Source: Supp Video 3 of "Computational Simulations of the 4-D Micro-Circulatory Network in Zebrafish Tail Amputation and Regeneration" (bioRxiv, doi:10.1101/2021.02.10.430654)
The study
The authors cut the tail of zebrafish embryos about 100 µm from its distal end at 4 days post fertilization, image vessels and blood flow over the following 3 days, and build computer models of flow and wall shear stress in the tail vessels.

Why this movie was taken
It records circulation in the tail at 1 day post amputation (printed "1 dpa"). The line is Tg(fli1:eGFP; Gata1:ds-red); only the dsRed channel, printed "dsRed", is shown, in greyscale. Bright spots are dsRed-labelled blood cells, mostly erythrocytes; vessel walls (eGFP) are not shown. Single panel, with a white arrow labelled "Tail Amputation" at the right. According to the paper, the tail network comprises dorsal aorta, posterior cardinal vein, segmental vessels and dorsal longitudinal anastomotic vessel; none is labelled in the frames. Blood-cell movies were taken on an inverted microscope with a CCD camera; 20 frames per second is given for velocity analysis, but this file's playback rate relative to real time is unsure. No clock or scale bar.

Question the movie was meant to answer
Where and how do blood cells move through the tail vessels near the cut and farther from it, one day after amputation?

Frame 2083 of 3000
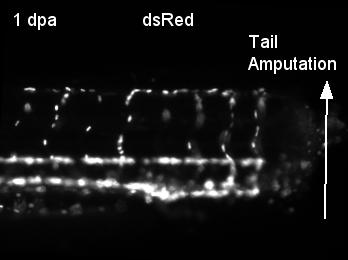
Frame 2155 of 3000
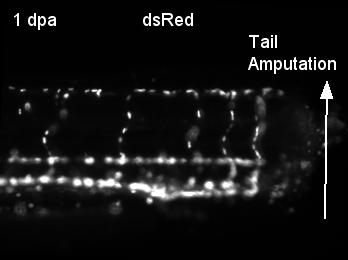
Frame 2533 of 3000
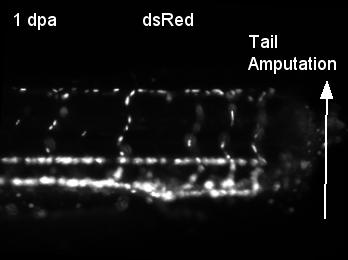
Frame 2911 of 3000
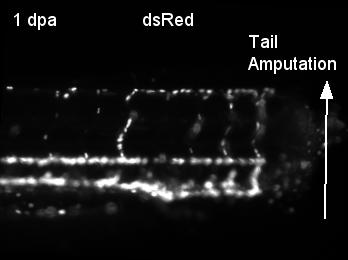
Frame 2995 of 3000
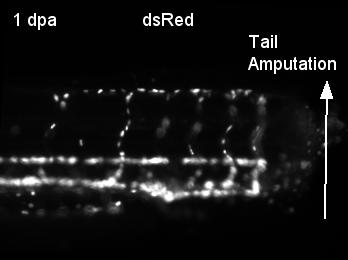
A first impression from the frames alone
A whole side channel goes quiet for hundreds of frames while a blurred cell sits at its outlet, then restarts. Seen: files or single sharp cells occupy the channel below the vein in most sampled frames up to about 1968. From about 2083 to 2823 the samples show almost only fixed dim spots and large blurred cells. A large blurred round cell drifts toward the outlet turn (2139-2225) and holds nearly one position there from about 2310 to 2738. By 2909 it is no longer at that spot, and cells are again in the channel at 2909-2995. The aorta, vein and segmental vessels stay perfused throughout. Inference: the outlet may have been plugged or nearly so, silencing all its feeds together. This would be a second case, far from the cut, of one cell gating a low-flow path. A pressure difference close to zero, or plasma flow without cells, could also explain it. The notes mention only that the channel clears.

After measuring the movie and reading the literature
Side channel's stall begins before exit cell stops
In one larval zebrafish tail, a small vessel network below the main vein loses nearly all moving blood cells for several hundred frames, and the slowdown begins before the blurred cell comes to rest at its exit, so that cell is unlikely to have started it; what did start it is not shown.

One day after tail amputation, this larva has a small network of vessels below the main tail vein, far from the cut. Blood cells drop into it through short feeders, run towards the tail and rejoin the vein near mid-field. The first reader saw it fall quiet while a blurred cell sat at its exit, and suggested that the cell plugged the outlet.

What was not established comes first. The cause of the arrest is not shown. My best upstream candidate, a connector from the level of the aorta, failed one test: its earlier gaps were not followed by significantly less channel traffic (8 gaps, p=0.19). It also refilled about 40 frames after the network restarted. Pressure and walls are not visible.

The quiet period is real. Detected cells passing mid-channel fall from 4-9 per 200 frames to 0, 0 and 1, while vein and aorta activity and focus hold. The blurred cell rests at the outlet from about 2150-2180 to 2786.

The plug reading fails on order. The last feeder entries before the arrest are at 2061 or earlier, and cells in the channel were slowing (2 tracks), before the blurred cell stopped. While it rested, one sharp cell left past it and another crossed almost the whole channel. After it left, only 1 of 6 feeders clearly resumed. These are refuting results that the first reader named. The cell may still have prolonged the arrest, because feeder x105 resumed as it left.

Supply changed at about the same time. Of 4 connectors, 2 lost cells and 2 did not. One of the two reliably delivers cells to the sub-vein vessel (r=0.60 at 10 frames, null 0.14-0.19); it was empty from 1991 to about 2831, against earlier gaps of at most 75 frames. Since gaps of that length were normal, its stop cannot be placed before the feeders stopped. Loss of two inlets together suggests a shared cause rather than one plug. Two trapped cells drifted backward and then forward, as expected near zero pressure drop; that is inference.

The 3 dpa movie has a similar network and a partial lull, but no whole-network arrest (0 of 1). The paper shows an unlabelled ladder of vessels in Fig. 2b, leaves it out of its models and does not report the event. Intermittent small-vessel flow is a known class; the nearest opened work concerns per-cell occlusion of segmental arteries. This is one event in one fish, with an uncertain clock.

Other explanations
1. Outlet plug as the starting cause (about 8%). For: it sits there 2180-2786; the x105 feeder resumes as it leaves. Against: order, slowing beforehand, 1 cell leaving past it, 1 crossing before it moves, 5 of 6 feeders still silent afterwards.
2. Outlet cell prolonging an arrest begun elsewhere (about 25%, compatible with the best explanation). The coincidence at 2786-2796 leaves it open.
3. Shared cause across two inlets (about 35%): both the x 63-72 and x 37-42 connectors lose cells while 2 others do not. A change in network pressure, or diversion of cells from both mouths, fits better than one plug at one mouth.
4. Change beyond the left field edge (about 20%): the left end runs backward at 2050-2130 and the restart enters from s=0.
5. Another cell plug: bright cell at the feeder arch (2061 to about 2190) or stalled sub-vein cell at x about 90 (2090-2760) (about 12%). Both come after the first feeder stops; the arch cell leaves without restart.
6. Blurred cell in a separate, deeper vessel (about 40%, not exclusive): overlaps sharp cells in projection and has an offset lane at the turn; not separable without walls or depth.
7. Cells excluded but plasma flow unchanged (under 5%): cells already inside stop or drift back. Focus drift, splice or bleaching (under 2%).

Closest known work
Nearest opened: PMC5747476 (keyword passages). Same: zebrafish trunk at about 4 dpf; each red cell nearly blocks a segmental artery, slows it and reduces further entry. Differs: per-cell slowing in segmental arteries, not a reversible arrest of a ventral network.
PMC8318303 (opened, keyword passages): one branch of caudal vein plexus loops slows until flow ceases at 56 hpf and is pruned, gata1:dsRed. Differs: hours, irreversible, earlier stage.
PMC8971683 (opened, keyword passages): tail amputation and segmental-artery wall shear stress, overlapping authors; passages returned do not report a sub-vein arrest.
Abstracts only: PMC3224481 (stopped-flow and intermittent-flow capillaries), PMC13681361 (capillary stalling), PMC10721208, PMC5054008, PMC10706262. A search for an aorta-to-plexus branch found no match.
Left as new: only a single recorded reversible arrest in this network, with its order of events.

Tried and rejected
Rejected: duplicate or spliced frames; focus loss; global fall in circulation; outlet plug as first event; connectors x51, x120 and the vein as source of the x 53-59 cells (at or below null).
Came out against my reading: connector gaps do not significantly lower later channel activity (p=0.19); smoothed connector-channel correlation not above null; connector cells return after the network restarts; connector stop not datable before the feeder stops.
Not conclusive: no clear stationary cell at the connector mouth, hidden by the aorta. In the sub-vein vessel a few peaks at 2421-2691 are counted in a region lit by the vein; not checked by eye.
Failed or unused: track script stopped after 2 tracks, and the second hops to the blurred cell after 2116; automated quiet-time thresholds misfired for several feeders and were replaced by kymographs and peak counts.

